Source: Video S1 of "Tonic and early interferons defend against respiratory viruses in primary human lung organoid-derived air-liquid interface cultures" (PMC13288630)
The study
The authors expand commercially available primary human bronchial and small airway epithelial cells as organoids, dissociate them, and grow them on transwell inserts at an air-liquid interface so that they can differentiate. They then use the cultures to study respiratory virus infection and interferon defences.

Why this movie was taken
It is part of the basic description of the human bronchial epithelium (HBE) cultures, before the infection experiments; no virus or drug is mentioned for it. The apical surface was washed with warm DPBS, then 50 µl of DPBS containing Dynabeads Protein G particles (30 µg/ml) was placed on it as a tracer for transport across the surface. Short videos were recorded by high-speed video microscopy on a Leica DMIL microscope. The view is a single transmitted-light panel with no fluorescent marker, so colours do not report a molecule. The frames carry no labels, clock or scale bar; frame interval and scale are not given.

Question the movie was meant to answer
Is there any sign of ciliary activity in the culture, and what, if anything, do the particles on its surface do over time?

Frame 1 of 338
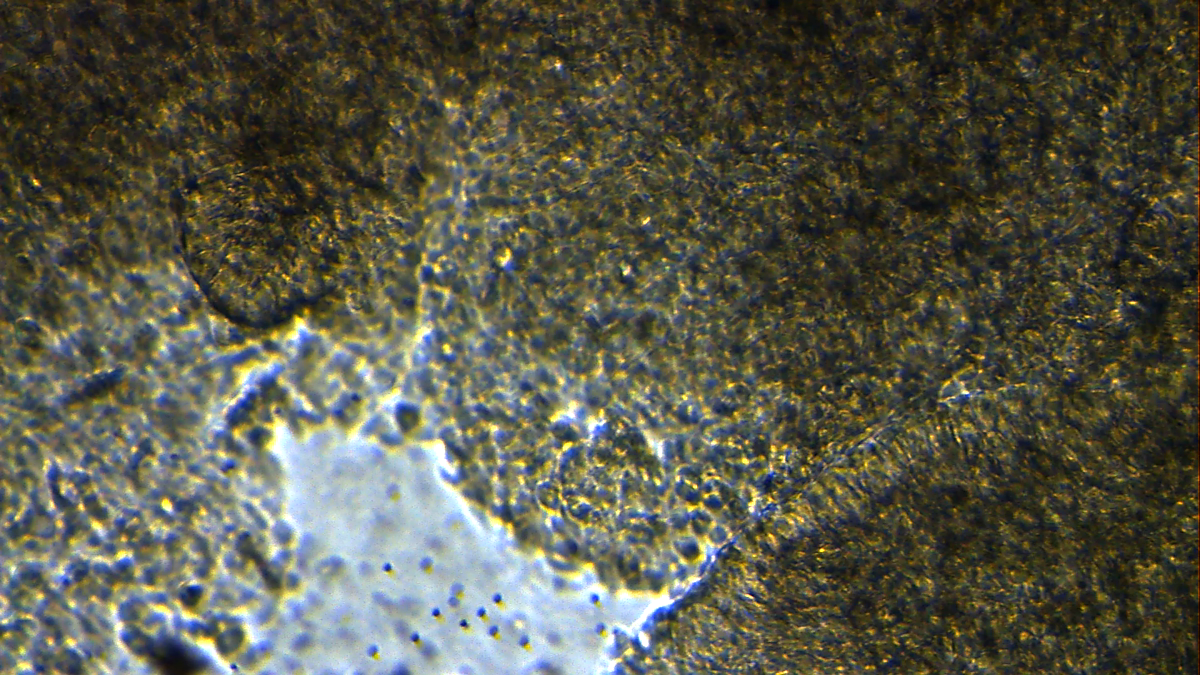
The culture is a human bronchial epithelium grown at an air-liquid interface. In such cultures, basal cells anchor the layer and give rise to secretory cells, which release mucins and fluid, and to multiciliated cells, each bearing a couple of hundred motile cilia. Axonemal dynein, powered by ATP, slides the ciliary microtubules to make each cilium bend, in airway typically around ten times a second. When neighbouring cells share a beat direction, their strokes add up to a current that clears mucus and trapped particles. Here the surface has been washed and covered with buffer, so the Dynabeads test whether cilia can drive fluid, with little of the original mucus left to carry them.

In this frame the epithelium is thick and uneven: densely packed, light-blocking tissue rises into a ridge or fold and a rounded mound, and thins toward a clear gap that is probably bare or nearly bare insert membrane. Small, uniform dark spheres over the gap are probably beads, some blurred because they lie at other depths, while the larger rounded bodies along its margin are more likely loose or shed cells. The fine streaky texture over the dense tissue could be cilia or just cell relief. A single still cannot show beating or transport, so both remain open.

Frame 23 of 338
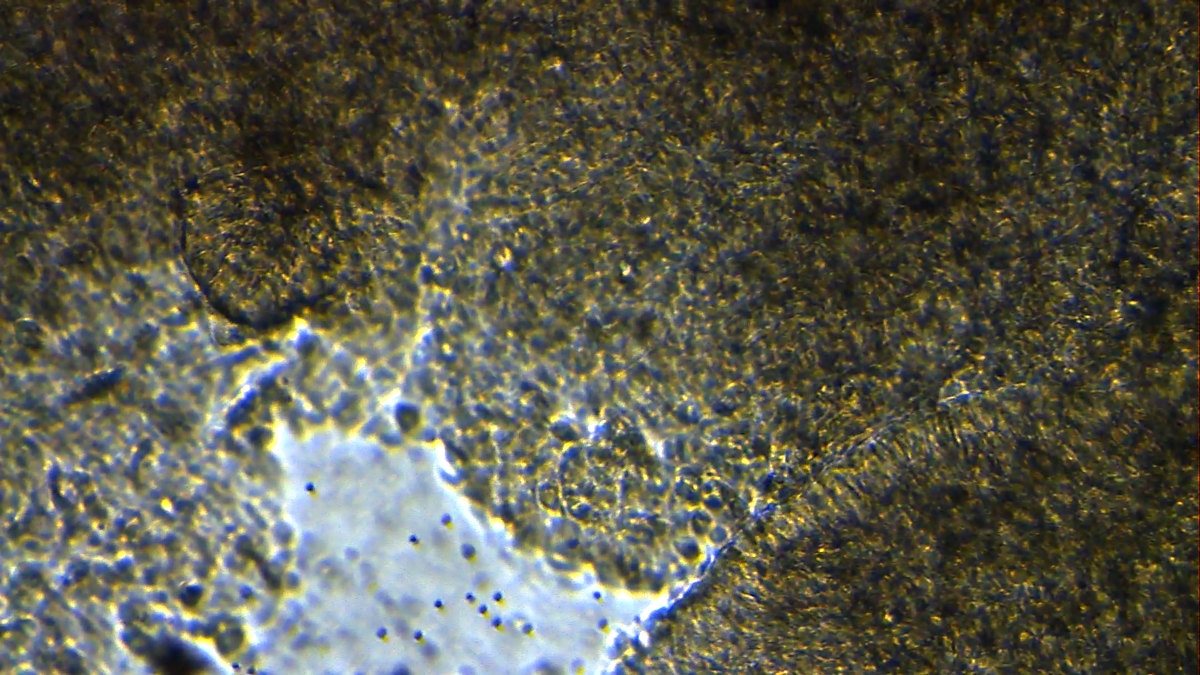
The epithelium is already beating, and the buffer over the gap flows. On cells along both margins, fixed spots brighten and darken rhythmically, about once every three to five frames, with different patches keeping different rates. Tissue outlines hold still, so this is most likely ciliary beating seen patch by patch; single cilia are not resolved.

Suspended beads glide smoothly in one general direction, obliquely across the gap toward the end nearest the mound. One bead leaves the cells on one side and crosses into the clear area, and a blurred one reaches the opposite margin and is lost against the cells. The shared course is too directed for Brownian motion alone.

Speeds differ: some beads in the central group and one near the far margin barely move, probably on or very near the substrate, where drag holds back flow. In other washed bronchial cultures, beads stayed still where ciliated cells were lacking (PMC5799192), so the moving beads here are probably dragged by fluid that neighbouring ciliated cells pump. Residual flow from pipetting or convection could still contribute.

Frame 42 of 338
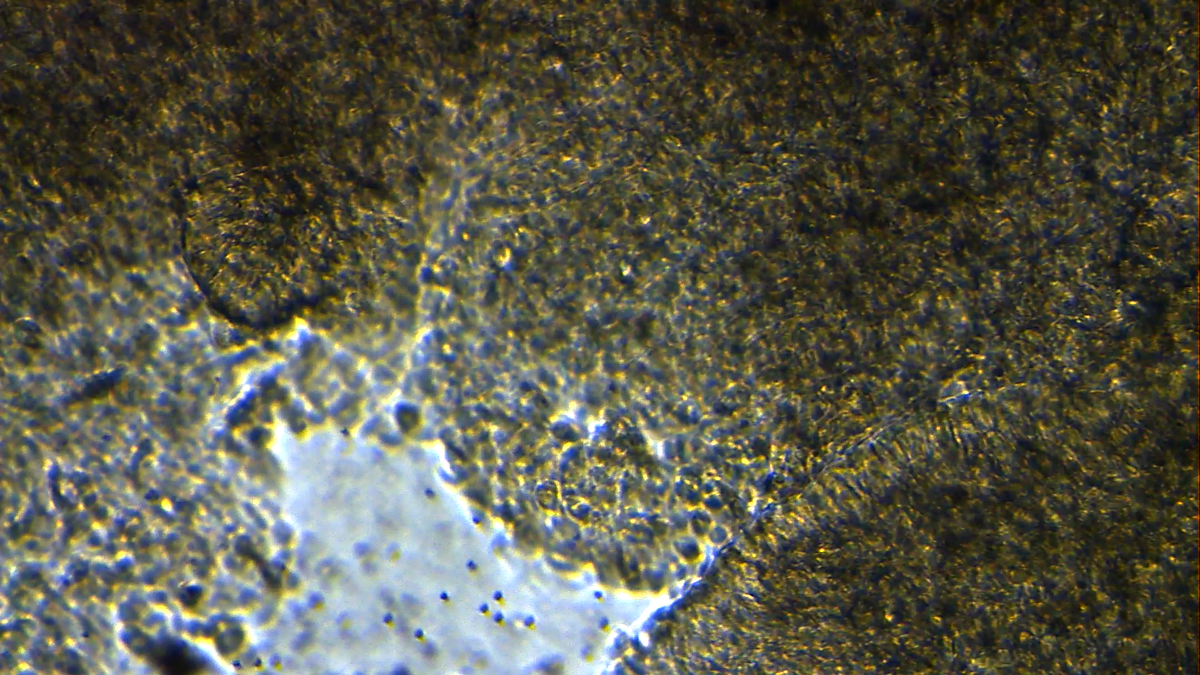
The buffer keeps flowing toward the end of the gap nearest the rounded mound, and it now carries beads up to the epithelial edge. The bead that had entered from the cell margin crosses the open patch and reaches the cells at that end. Two others meet the side margin, where at least one becomes hard to follow against the tissue. Another gains about half its speed as it nears that margin, as expected if ciliated cells there or just beyond pull fluid toward themselves.

One bead in the central group drifts steadily away while its close neighbours barely shift, and the bead by the far margin hardly moves. Such differences over short distances fit beads on or near the substrate beneath freely carried ones.

The cells beside that exit margin, and those on the opposite side, keep pulsing rhythmically. Active cilia therefore lie at both ends of the beads' route, and the flow shows no obvious slowing. Both favour a ciliary pump over dying pipetting currents, although the interval may be brief and some convection remains possible.

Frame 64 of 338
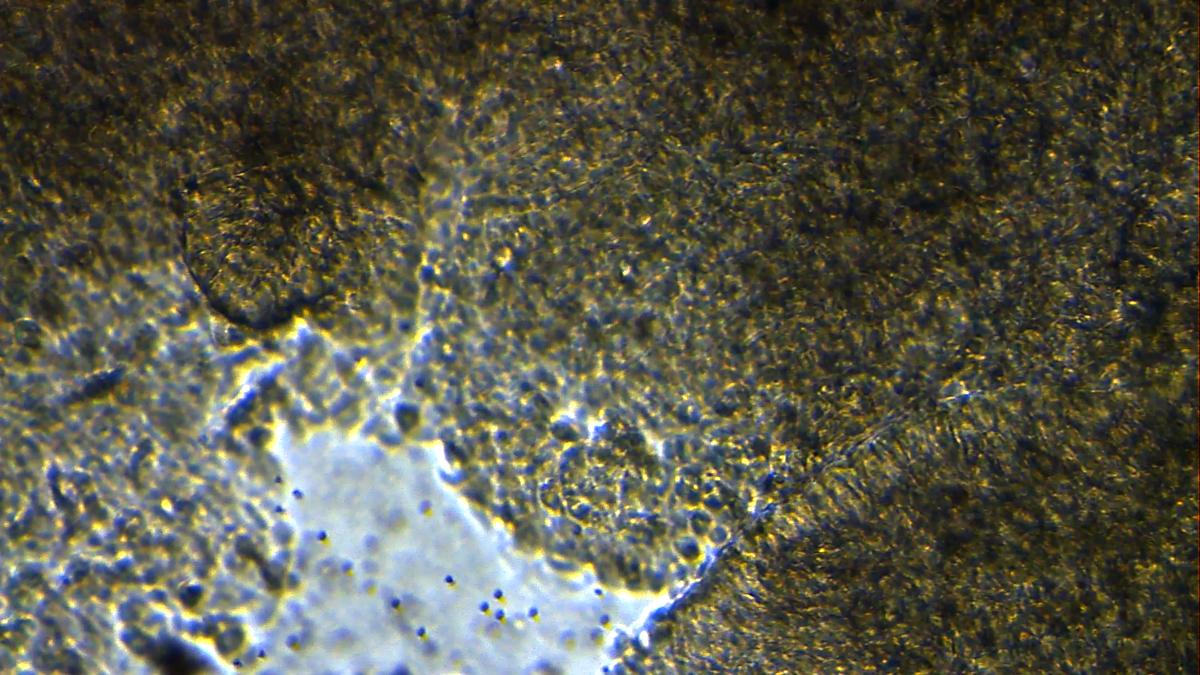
The buffer current continues over the epithelium and speeds up there instead of stopping at the edge of the gap. One bead that was near the side margin crosses it, passes the rounded dark body and travels on above the cells, gaining about half again in speed. The bead that had reached the cells nearest the mound moves on over them and quickens to nearly twice its pace in the open. Neither seems caught by residual mucus or by the cell surface.

Fresh beads emerge from over the opposite tissue and enter the gap obliquely, so fluid passes through the patch from one side to the other. They move at about half to four-fifths of the speed of beads at the exit, whose paths turn more directly toward the mound. The fastest of them slows as it comes off the cells. Faster flow over tissue on both sides fits driving by the pulsing cells there, though differences in bead height could also explain it.

Most of the central cluster barely shifts, as expected for beads resting on or very near the substrate.

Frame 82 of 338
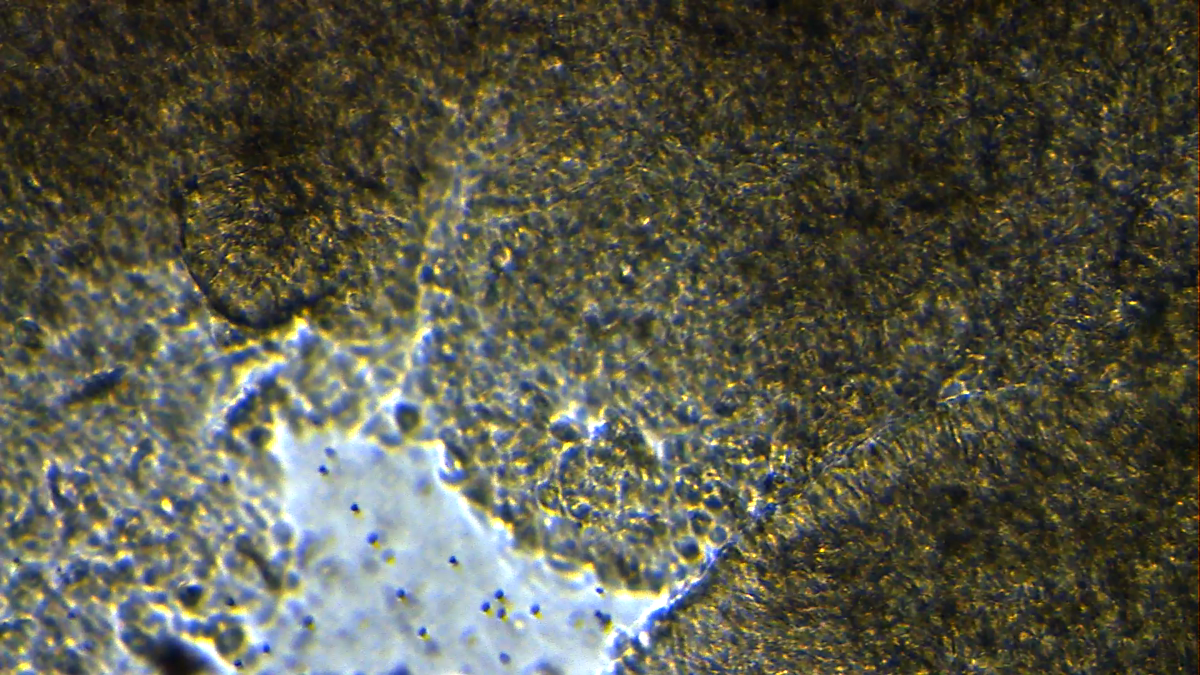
The buffer current now carries a loose train of beads through the patch near the opposite tissue. They advance toward the mound by nearly equal steps and largely keep their spacing, while the leading bead reaches the cells at that end. Speed falls off across the gap: the leading beads travel fastest, those behind them more slowly, and the central cluster scarcely moves. Two beads between the train and cluster creep the same way, so they are probably carried in slow fluid near the membrane rather than stuck to it.

The slow beads also report the strokes themselves. The nearly stationary ones rock to and fro about every four frames, by roughly a tenth of a bead's width, and beads far apart rock in unison while the tissue stays still. Beating cilia would push the fluid in pulses like this; steady convection would not, although vibration of the liquid could.

The flicker beside the ridge is rhythmic at a similar rate, so it is probably beating cilia. Neighbouring patches keep their own rates, and many strokes averaged together leave a net current in one direction.

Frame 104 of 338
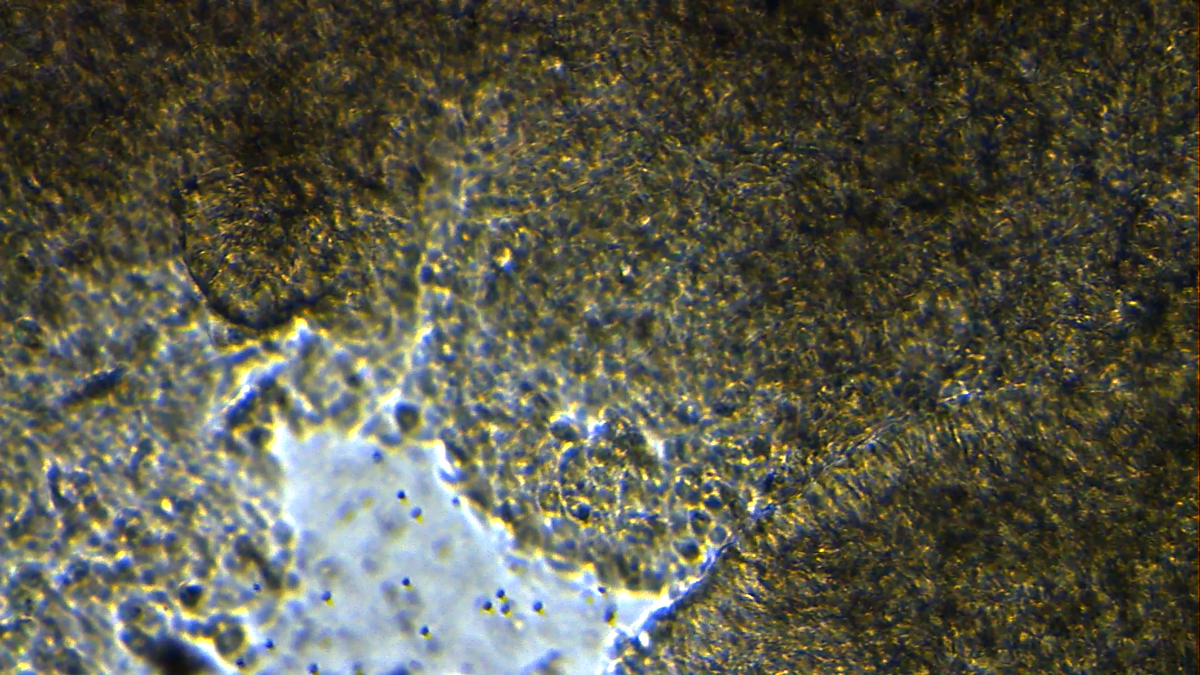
The current strengthens as the fluid nears the epithelium. The leading bead of the train passes onto the cells below the mound and gains roughly 70% in speed as it crosses the edge. A slow bead between train and cluster speeds up about two- to threefold before meeting the side margin. The beads behind the leader, still in the open, hold a nearly constant pace and spacing.

The two accelerating beads approach from different sides, and their paths converge toward the cells at the narrow end. This is what a local pump there would produce, probably the multiciliated cells that pulse along that margin, drawing fluid across the patch. That bead's change of pace also revises my emphasis on shear near the membrane: position relative to the epithelium seems to matter too, although the beads could be lifted into faster fluid as they approach the thicker tissue.

The central cluster still creeps and rocks in place, while another bead advances from the opposite tissue, so flow is sustained.

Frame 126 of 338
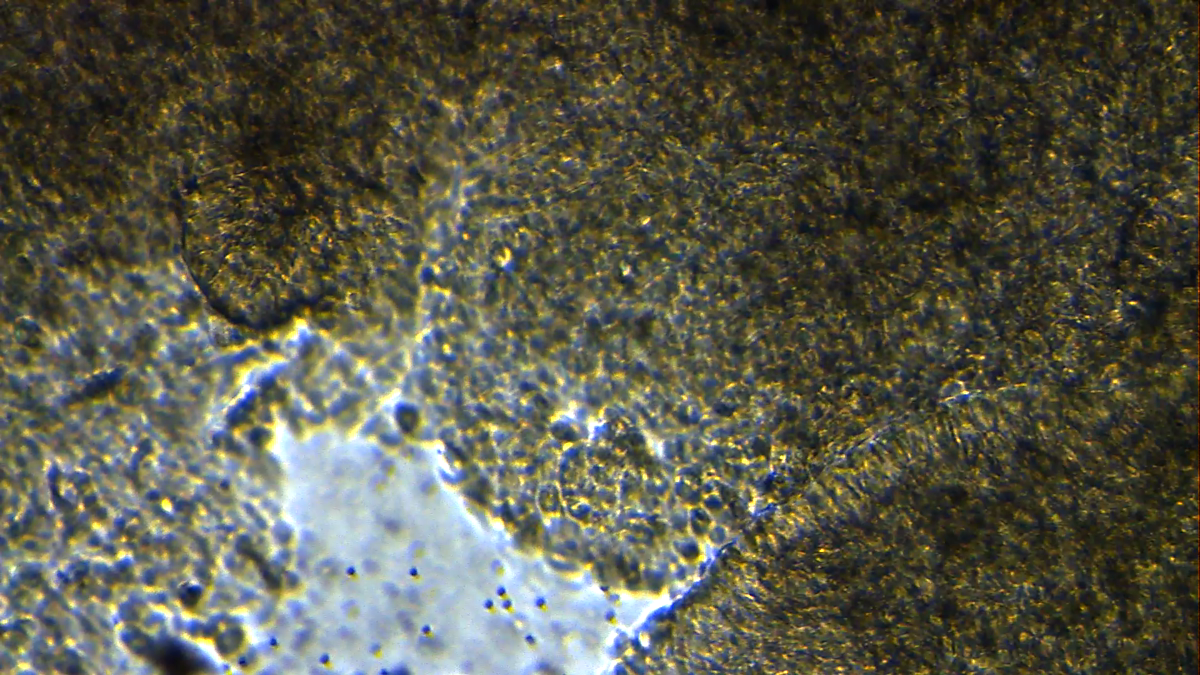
The current still draws beads out of the open patch and onto the epithelium. The train's leading bead disappears over the cells at the narrow end. The two behind it gain roughly 40% in speed as they approach the edge; one reaches the rounded body and is lost there, the other arrives at the adjoining margin. The front one speeds up first, so their spacing widens, as expected in fluid being pulled faster toward an edge.

Their paths fan slightly apart, which weakens my suggestion of convergence on one local pump. Many ciliated cells along a broader stretch of epithelium are a likelier source, and rhythmic pulsing is indeed spread along both the narrow end and the side margin.

A bead near the opposite tissue advances steadily, nearly three times faster than one nearer the narrow end that creeps beside the slow cluster. Distance from the exit therefore cannot set speed alone; height above the membrane or position across the stream probably matters too. Flow persists without reversal.

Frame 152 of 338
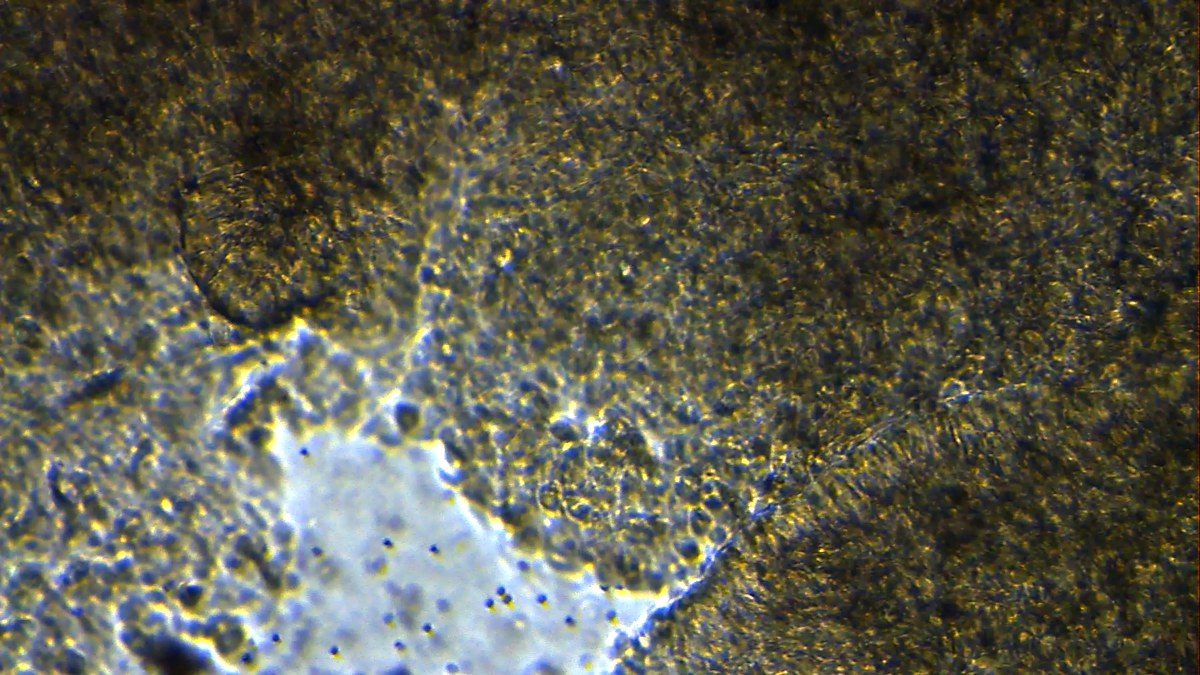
The current keeps drawing fluid in from over the epithelium. A fresh bead travels over the tissue opposite the exit margin and enters the patch near its narrow end, heading toward the mound. It slows by about a fifth as it comes off the cells, yet still runs two to three times faster than the sharp beads farther out in the open. Since they are similarly in focus, height alone probably doesn't explain the gap; proximity to beating tissue may matter. A blurred bead near the same margin is slow, however, so depth probably contributes too.

The two open-water beads gain speed and bend toward the narrow end as they advance. The one that had been creeping roughly doubles its pace, so it was carried rather than stuck. Its neighbour remains faster and closes in, while the central cluster barely shifts.

Inflow and outflow over pulsing cells fit coordinated ciliary transport across the epithelium, with the gap simply passed over.

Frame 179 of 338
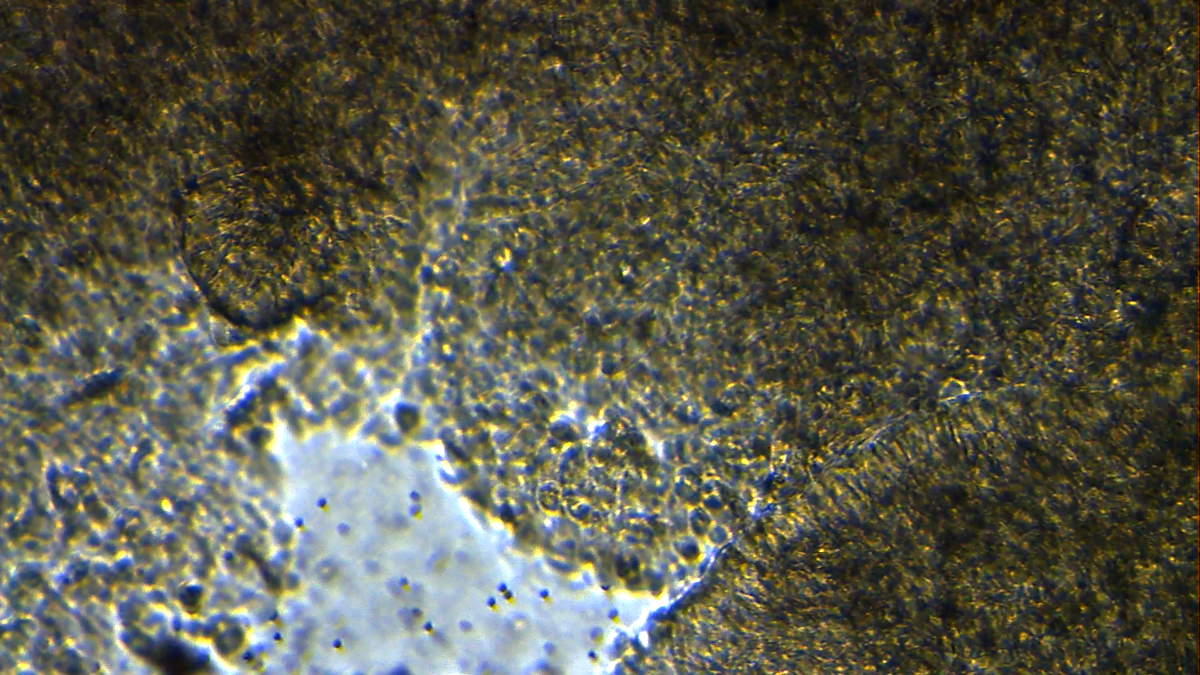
The current pulls harder on beads as they near the epithelium. The bead that had been creeping beside the central cluster now pulls ahead of its neighbour, bends toward the narrow end and roughly doubles its speed before merging with the cell margin. It stays in sharp focus for most of this run, so a large lift into faster fluid seems unlikely, and closeness to the rhythmically pulsing margin is the simpler explanation. Its neighbour, farther from the edge, speeds up later and less.

Depth matters too. Two fresh beads come in from the opposite tissue, and the sharp leading one travels more than twice as fast as a blurred bead close by, almost drawing level with it. At nearly the same place, that difference fits shear between fluid layers. The cluster again barely shifts.

The fast bead noted at the narrow end has crossed onto the cells and is lost. Supply and removal therefore continue without pause or reversal, as a sustained ciliary pump would maintain.

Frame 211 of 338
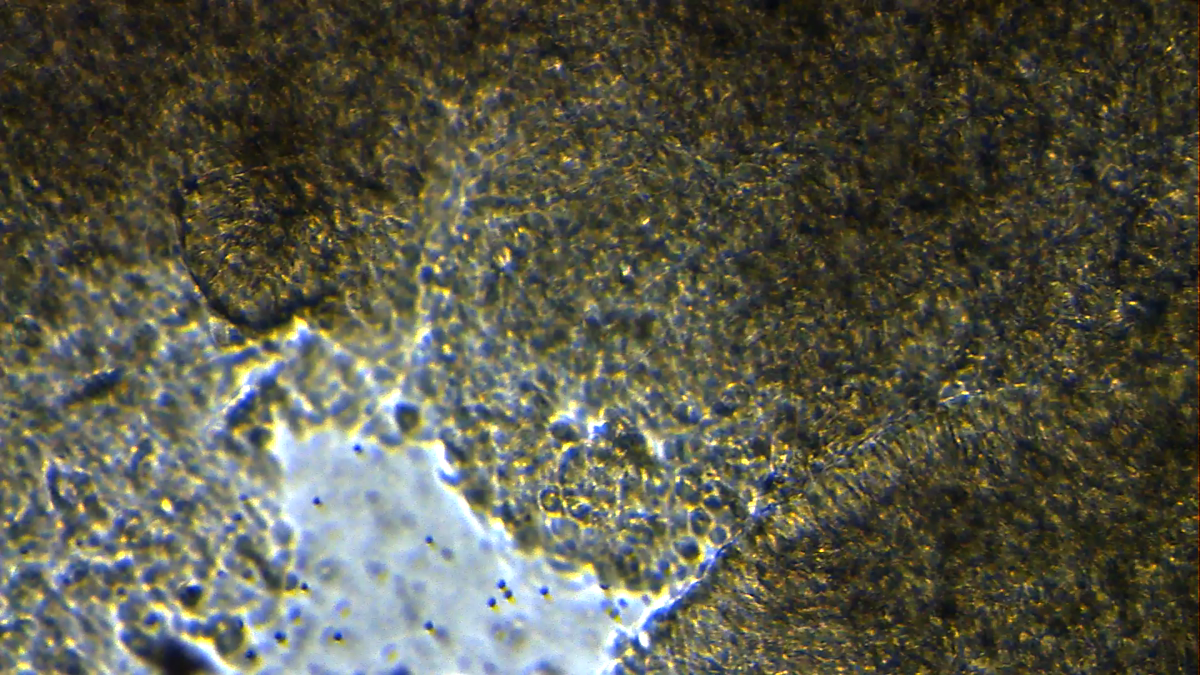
The current has become a steady, repeatable stream, with successive beads following nearly the same route from the opposite tissue toward the narrow end. Two enter in file, hold a nearly constant pace and bend toward the mound; the leader passes onto the cells. A third follows, crossing from over the epithelium with little slowing and taking almost their path at similar speed. Stable flow that passes from pulsing epithelium to pulsing epithelium fits a cell layer whose cilia keep beating with a shared average direction, even though their rates differ from patch to patch.

The same beads weaken my idea that nearness to the exit always means a strong acceleration: one gains only slightly, the other almost nothing while still in the open. Layering shows again beside the slowly creeping cluster, where a blurred bead gains on a sharp one ahead of it. Blur therefore doesn't mean slow; this bead is probably higher, in faster fluid. Near the rounded body, two neighbouring beads part toward different stretches of margin, consistent with distributed pumping.

